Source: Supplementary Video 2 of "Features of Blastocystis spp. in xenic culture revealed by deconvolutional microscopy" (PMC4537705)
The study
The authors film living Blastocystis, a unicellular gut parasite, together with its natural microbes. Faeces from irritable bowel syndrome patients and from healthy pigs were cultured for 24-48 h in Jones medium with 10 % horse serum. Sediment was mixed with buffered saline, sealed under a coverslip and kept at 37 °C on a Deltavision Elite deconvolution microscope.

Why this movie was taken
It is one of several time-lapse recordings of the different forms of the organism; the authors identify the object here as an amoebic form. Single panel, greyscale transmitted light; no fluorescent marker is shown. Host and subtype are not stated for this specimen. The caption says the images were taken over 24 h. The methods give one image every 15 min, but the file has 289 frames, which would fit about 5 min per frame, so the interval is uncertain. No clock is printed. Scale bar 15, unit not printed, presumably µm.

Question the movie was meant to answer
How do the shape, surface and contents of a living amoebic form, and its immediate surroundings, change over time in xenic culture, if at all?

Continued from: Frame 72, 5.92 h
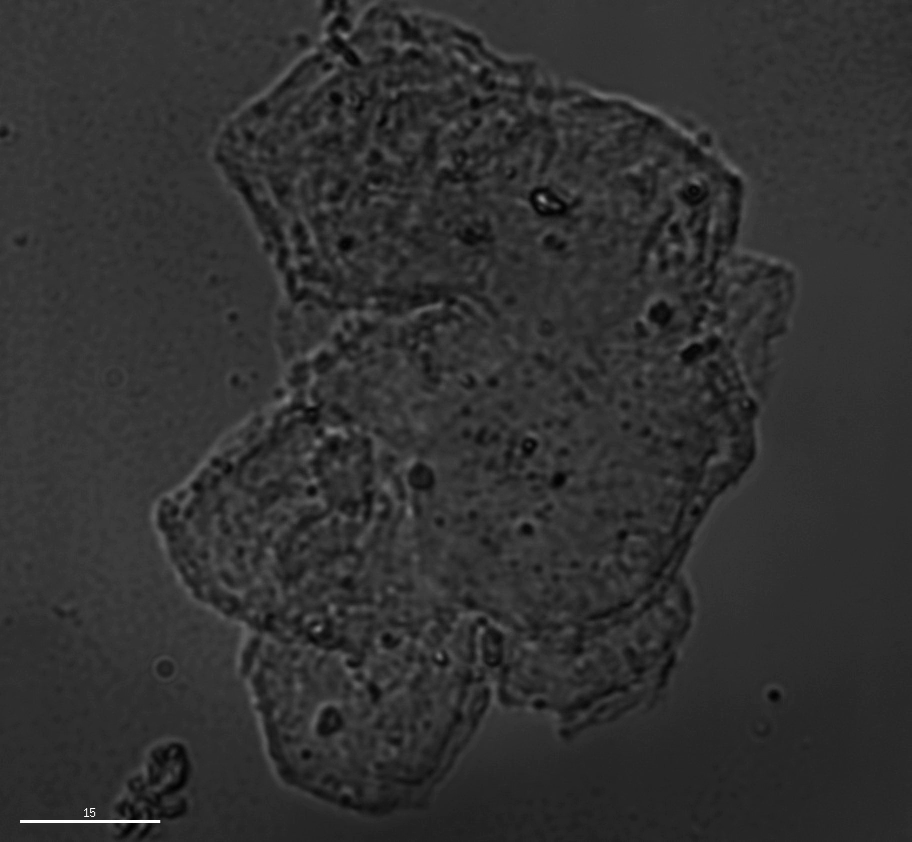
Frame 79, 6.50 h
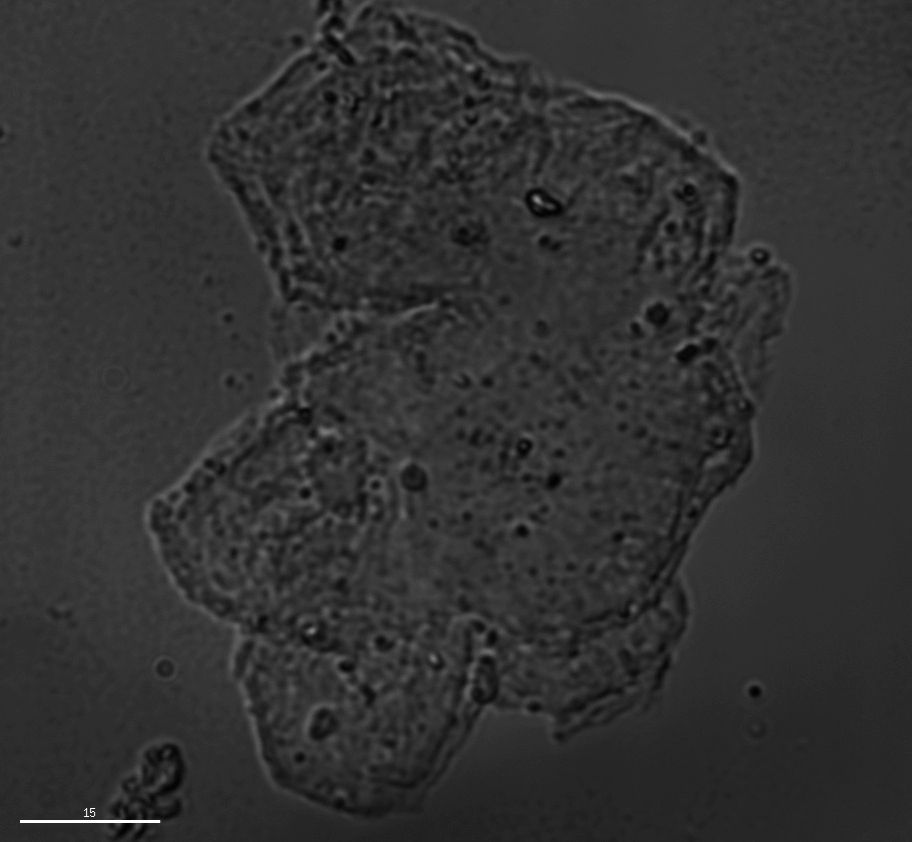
The body still neither crawls nor streams, while loose objects around it move independently and it goes on spreading slowly, by about 0.3 to 0.4 µm both lengthwise and across. The elongated object in the cleft between the lower lobes slides about 3.5 µm toward the cleft's open end, mostly by 6.33 h, then nearly stops. The plates beside it move far less, so a microbe squeezed or slipping through a gap remains likelier than a vesicle being carried by cytoplasm. Its outline lengthens and then shortens on the way, as a compressed cell or a tilting rod would, though unstained it could be debris.

A ringed particle about 2 µm wide appears on the edge of the thin side plate by 6.17 h and is still there 20 minutes later. It has probably settled or adhered; no pocket forms around it. The dark particle that arrived beyond the lower lobes shifts about 1.7 µm in the first five minutes and then stays, so it has probably settled on the glass too. The older, fainter particle beside it keeps its place. The ringed inclusion near the upper margin loses its ring again, so focus remains a possible cause of its change.

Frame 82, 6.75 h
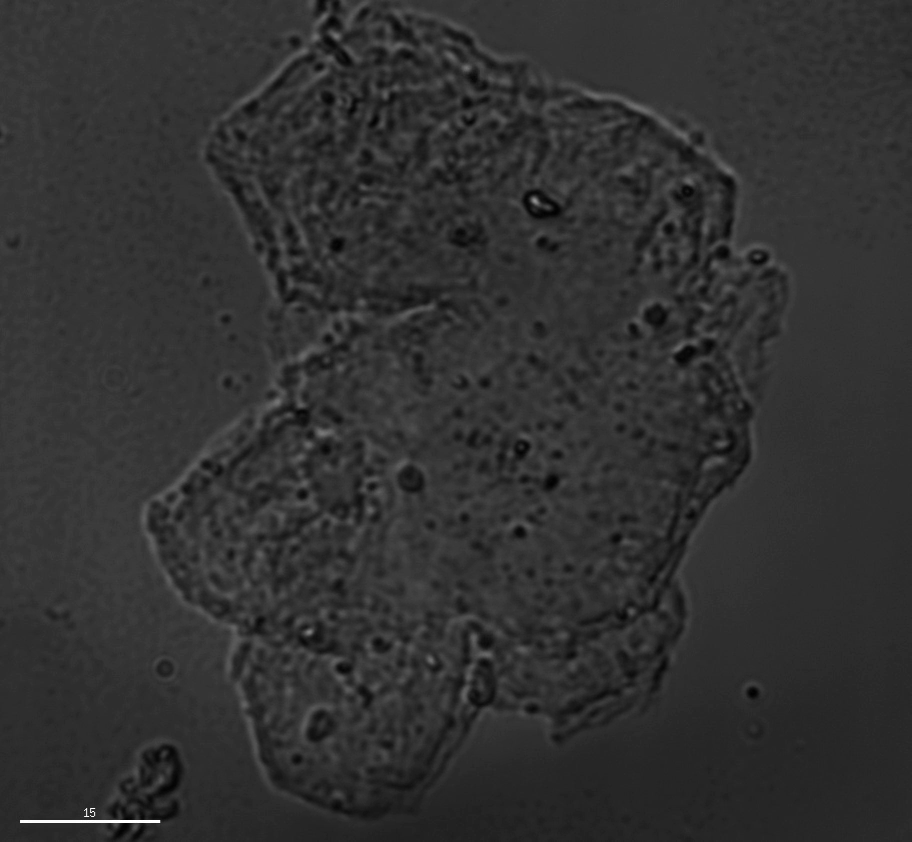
The body still neither crawls nor visibly moves its contents: its lobes, inclusions, the nearby clump and the isolated particle beyond the lower lobes shift together by only about 0.2 to 0.3 µm, as residual drift would produce. The elongated object in the cleft has essentially stopped, staying beside the same plate edges. It has probably lodged there; continued swimming or active transport by the body is not supported at this interval.

Just above it, two small dark spots give way to a single broader one by 6.67 h. They may be loose microbes rearranging in the gap or overlapping in projection, so I would not call this fusion.

The ringed particle on the thin side plate keeps its place but appears flatter from 6.58 h, perhaps an oval microbe tilting while held at the edge. A dark spot also appears near that plate's base at 6.58 h and remains. It could be another settled particle, though a structure entering focus is possible. No pocket forms around either, so engulfment remains unsupported.

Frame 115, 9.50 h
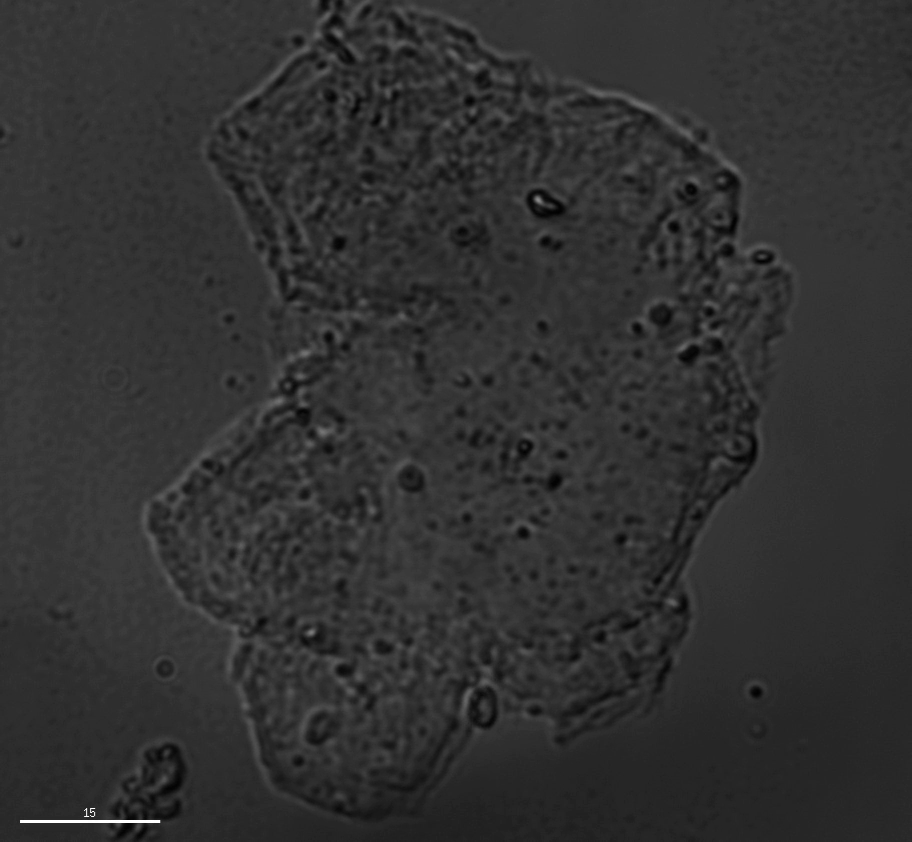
The body still neither crawls nor streams over nearly three hours, but its margins and the loose objects beside them change. Rounded, ringed profiles about 2 to 3 µm wide develop along the margin on the side-plate side: one in the small marginal bulge by about 7.7 h, and two near the upper corner by about 8.6 h. They persist while the central inclusions keep their pattern and sharpness, so a general focus shift explains them poorly. They are probably microbes, perhaps yeasts or round bacteria, collecting at or under the plate edges. Membrane blebs or swelling vesicles are alternatives, and no division is visible.

The oval object in the cleft moves about 2.5 µm farther toward the open end, creeping at first and going fastest after 9 h, so my reading that it had lodged was premature. It now has a distinct rim, which suits a yeast-like cell working outward through the gap. The plates beside it do not follow. Its outward path argues against engulfment.

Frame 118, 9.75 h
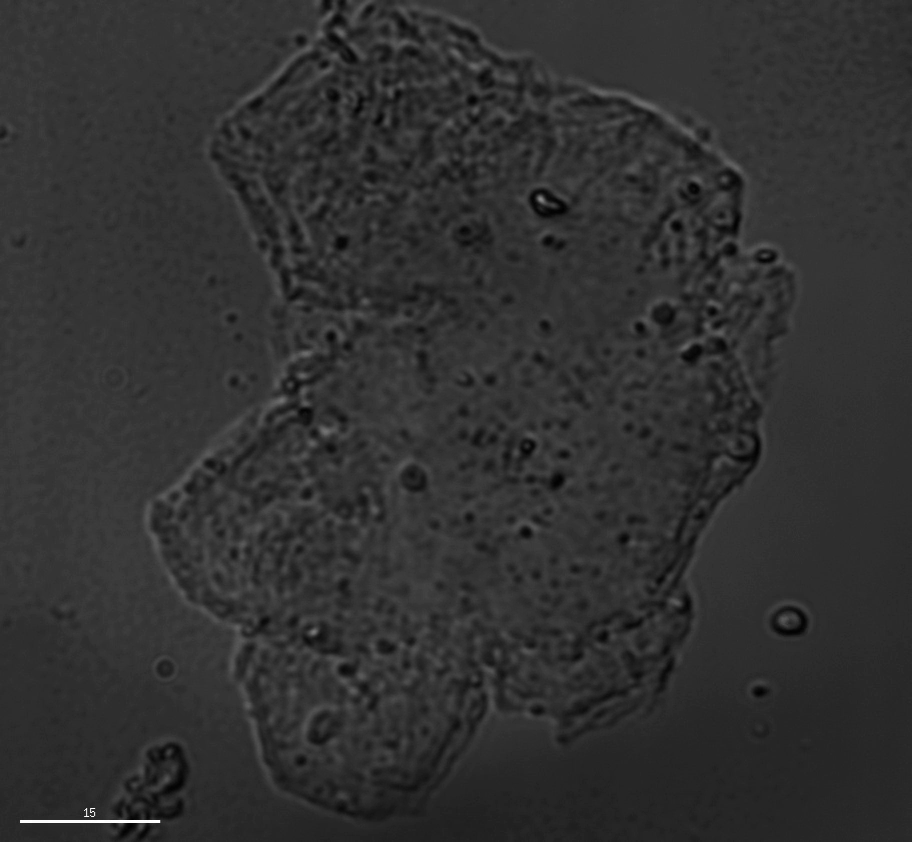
The oval object leaves the cleft and becomes a free particle in the fluid, while the body neither crawls nor streams. It clears the gap by 9.58 h, moving about 4 µm, then goes another 6 µm along the lower lobe's margin with its long axis turning. At 9.75 h an oval of similar size, roughly 3 by 4 µm, lies about 39 µm away beyond the opposite lobe. This is probably the same object, though one frame gap cannot exclude a second one.

The short steps need only Brownian motion once confinement ends. The last jump is long for diffusion in five minutes and suggests local flow or swimming, unless the true interval is longer. A yeast-like cell fits, and a small Blastocystis cell is possible.

The cleft keeps its shape after the release, and the body and nearby clump drift only about 0.3 µm together. The body therefore shows no sign of expelling it actively, and the release rules out engulfment of this object in the cleft.

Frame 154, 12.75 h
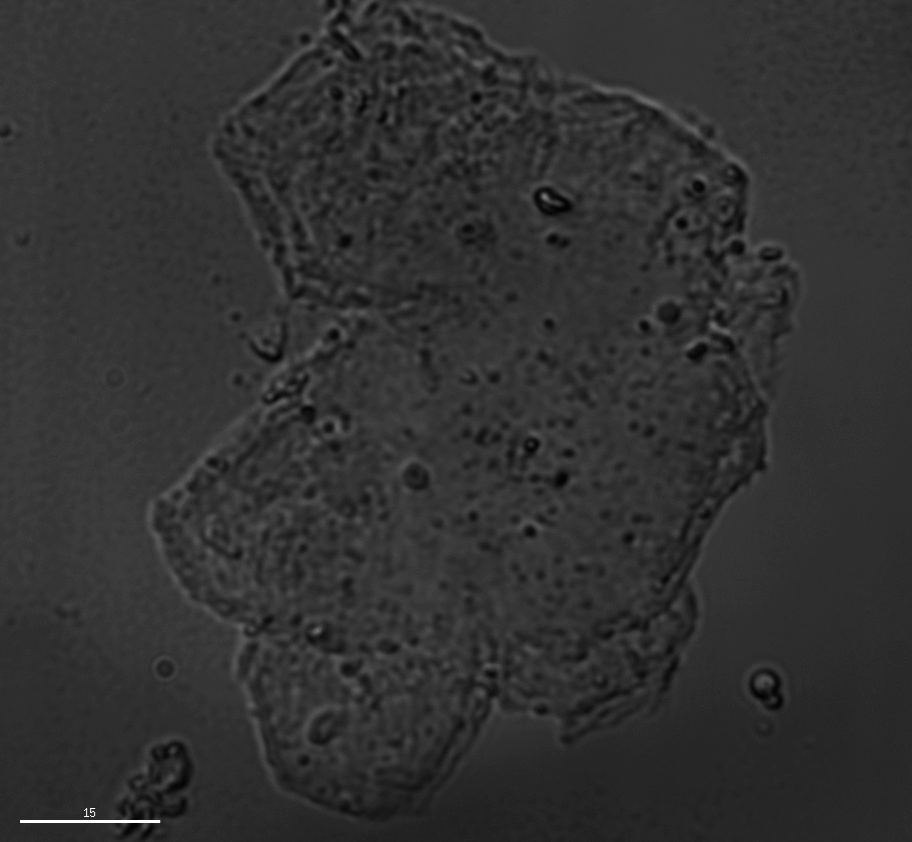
The body still neither crawls nor streams over three hours, but more microbe-sized objects come free from its margins. A small bright-centred object at the edge of the lower side lobe is there at 10.50 h and gone at 10.58 h, when a cup-shaped particle lies about 15 µm away in the fluid. By 10.67 h a similar particle, about 2 µm wide, sits on the isolated dark particle beyond the lobes. The ringed profile in the marginal bulge follows: it protrudes at 11.00 h, and by 11.08 h the bulge is an angular corner and a free sphere of about 3.6 µm lies 16 µm from it. At 11.17 h the sphere joins the other two.

The timing favours microbes slipping out from under plate edges over blebs that collapsed. The body has spread only another 0.2 to 0.4 µm, so loosening plates may have helped, but this is a guess. The trio then holds together and resembles a budding yeast; its arrival in pieces favours adhesion over division.

The oval released earlier wanders through the fluid, touches the tip of the lowest lobe at 10.42 h and is last seen at 10.50 h. In the notch, a separate rounded body appears by 9.92 h and opens into a persistent cup-shaped remnant by about 11.25 h. A ruptured cell or a thin plate curling passively would fit, and no engulfment is visible.

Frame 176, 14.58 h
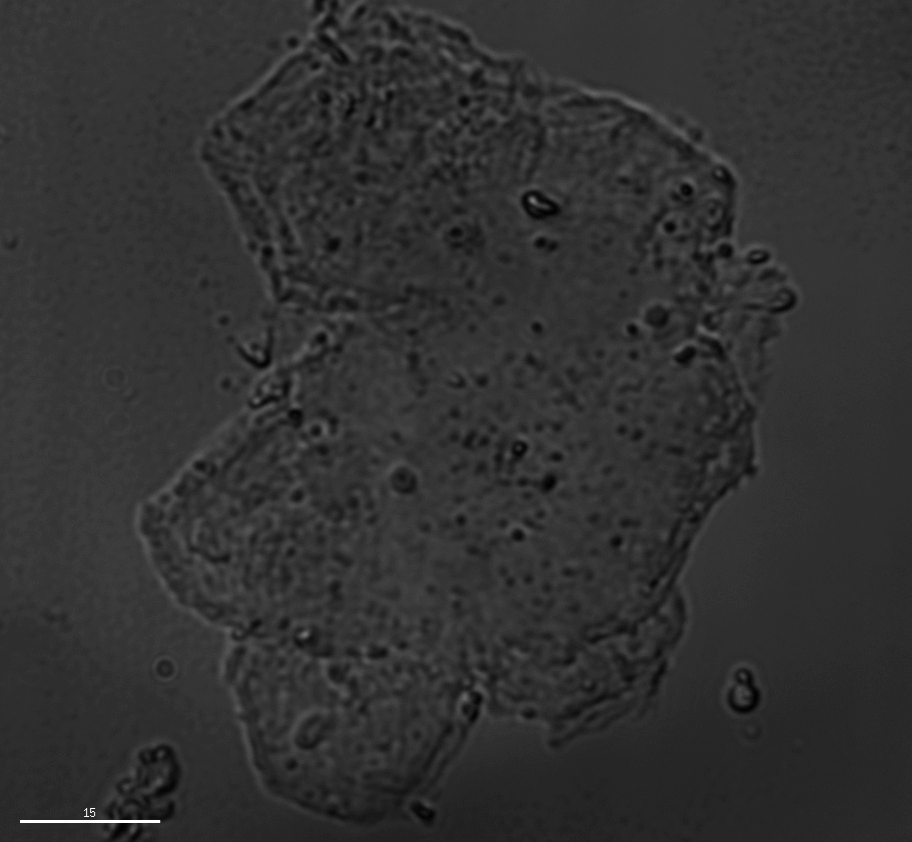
The body still neither crawls nor streams, shifting about 1.3 µm together with the nearby clump, as drift would do, while microbe-like objects travel and dock around it. The ringed sphere and its smaller bright-centred neighbour stay on the dark particle through 13.58 h. By 13.67 h only the dark particle remains there, and a similar sphere with a small companion touches the tip of the lowest lobe, about 36 µm away. It hovers there, lies clear of the margin at 13.92 h, docks again by 14.00 h and stays through 14.33 h. By 14.42 h a sphere with a companion sits on the dark particle once more, turned the other way.

This is probably one pair leaving and returning, though separate pairs could swap places. The two members arrived separately, so they probably stick to each other firmly and to the dark particle and lobe only weakly; budding is not needed. The lobe forms no pocket around them. A rod-like object about 2 µm long shows in the fluid at 13.75 h and is left at the lobe tip when the pair departs.

In the cleft, two dark round spots give way by 13.67 h to a persistent, waisted oval about 4 µm long, perhaps the same pair turning, lodged where the earlier object escaped. A club-shaped profile sharpens on the side plate at the end; curling plate or adherent rod cannot be distinguished.

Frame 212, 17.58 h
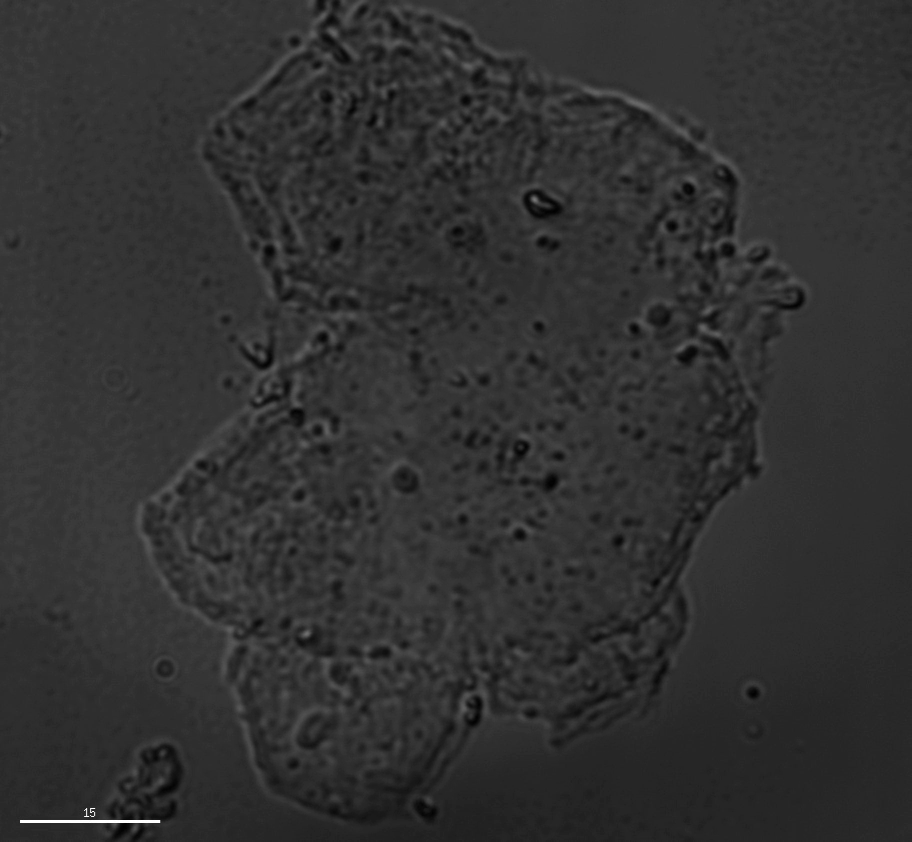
The body still neither crawls nor streams, shifting only about 0.2 µm in three hours, while the roaming pair of microbe-like objects leaves the dark particle again. The ringed sphere and its small companion stay there through 16.00 h. By 16.08 h the dark particle is alone and a similar sphere touches the rod at the tip of the lowest lobe. It then wanders: clear of the margin by 16.25 h, in the open fluid at 16.67 and 16.75 h, back at the lobe tip at 16.83 and 16.92 h, at the edge of the field at 17.08 h, inside it once more at 17.42 h, and out of view at 17.58 h. Its contacts are loose and reversible, and the lobe neither holds nor engulfs it.

The small companion goes with the sphere to almost every place where both can be made out. A bud would do this, but these two came together in the fluid from separate sites, so firm adhesion remains the better reading. Jumps of up to about 40 µm between frames, in no steady direction, suit diffusion with some flow; swimming cannot be excluded.

The oval in the cleft gains a clearer rim but barely moves, so it is probably lodged for now. The club-shaped tip on the side plate extends less than 1 µm, as a loosening plate or a pivoting rod would; a single-sided change this small is not convincing as a pseudopod.

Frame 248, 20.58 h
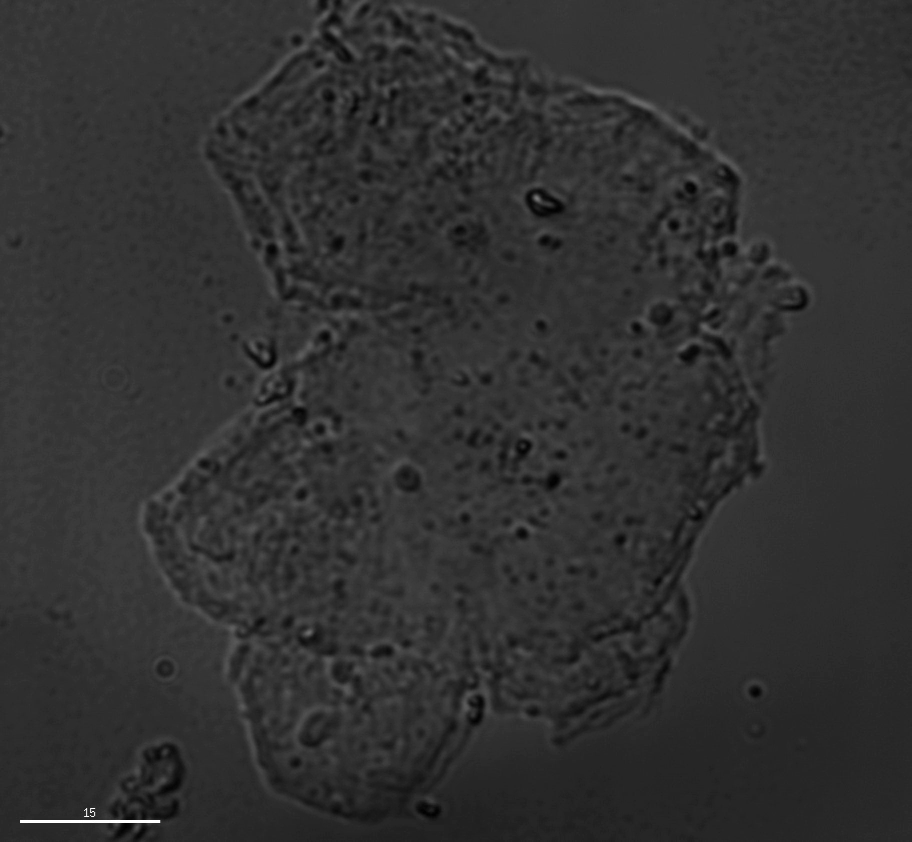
The body still neither crawls nor streams over three more hours, and after one last visit its surroundings nearly stop changing too. The ringed sphere returns with its small companion to the rod at the tip of the lowest lobe by 17.67 h, stays about 20 minutes, and is gone at 18.08 h. It is not seen in the fluid for the rest of the interval, so it has probably left the field or focal plane. This repeated, brief docking at the same rod suggests a weakly sticky spot there, and again no pocket forms.

The body's corners, seams, granules and refractile inclusion move only about 0.2 to 0.3 µm, together with the nearby clump, as drift would do. The oval in the cleft also keeps its place, which supports lodging for now. The rod at the lobe tip turns slightly but stays attached. One profile on the side plate becomes rounder, perhaps a held microbe tilting, and the club-shaped tip advances no farther, weakening the case for a pseudopod.

The fluid shows no obvious build-up of microbes at 37 °C. Limited nutrients or oxygen exposure could restrain gut anaerobes here, though growth outside this plane would be missed. The body's stability over these hours suits inert squamous material, but does not exclude dormancy.

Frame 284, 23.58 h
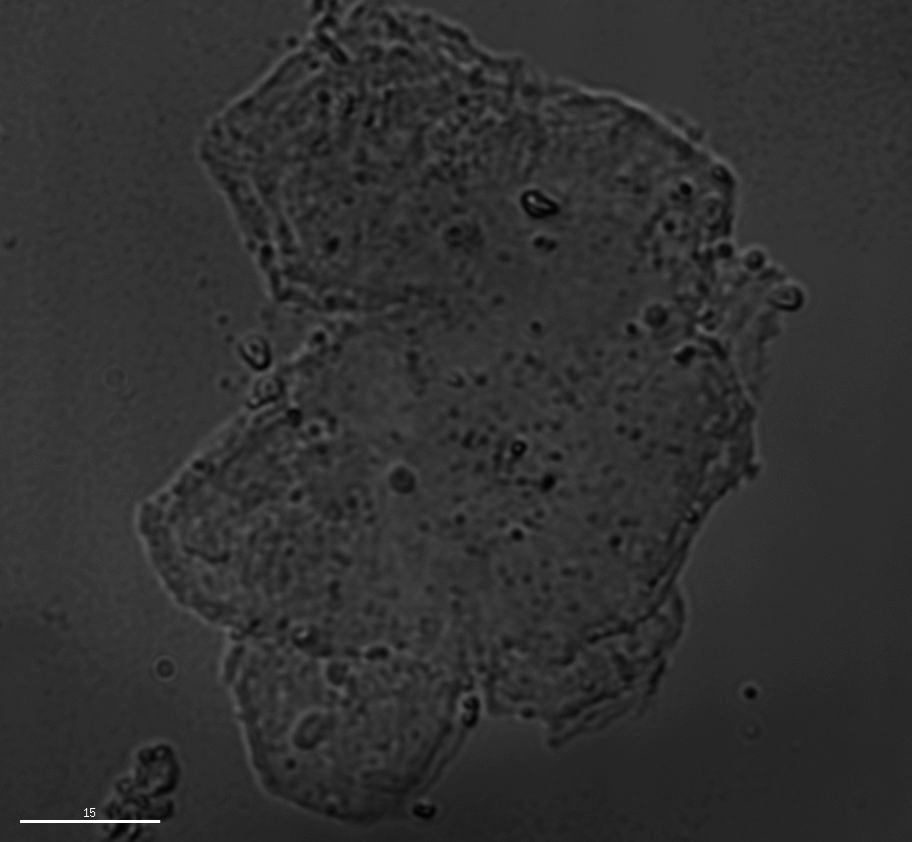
The body ends almost a full day without crawling, streaming or lysing. Over these three hours its lobes, seams, granules and refractile inclusion shift together by about 0.5 µm, and the nearby clump and the isolated particle in the fluid match them, so this is drift; the slow spreading of the first hours has stopped. Stillness alone does not decide what it is: published amoeboid *Blastocystis* bear pseudopodia, yet no movement has been reported for them (PMC10732137). The great size, angular outline and stacked plates are the stronger reason to prefer inert, probably shed squamous cells, since amoebic forms in one culture study measured only 2.9 to 8.0 µm (PMC3853151). Dormancy cannot be excluded without a viability test.

Only attached objects change. By about 20.9 h the rounded profile held at the edge of the side plate darkens, gains a ring and settles less than 1 µm nearer the plate, then stays there, as a loosely held microbe turning or refocusing would. The cup-shaped remnant in the notch slowly closes, perhaps by passive curling or tilting, and a rounded profile beside it gains a clearer ring. The oval stays lodged in the cleft, the rod stays at the lobe tip, and the roaming sphere is not seen again. No engulfment is visible.

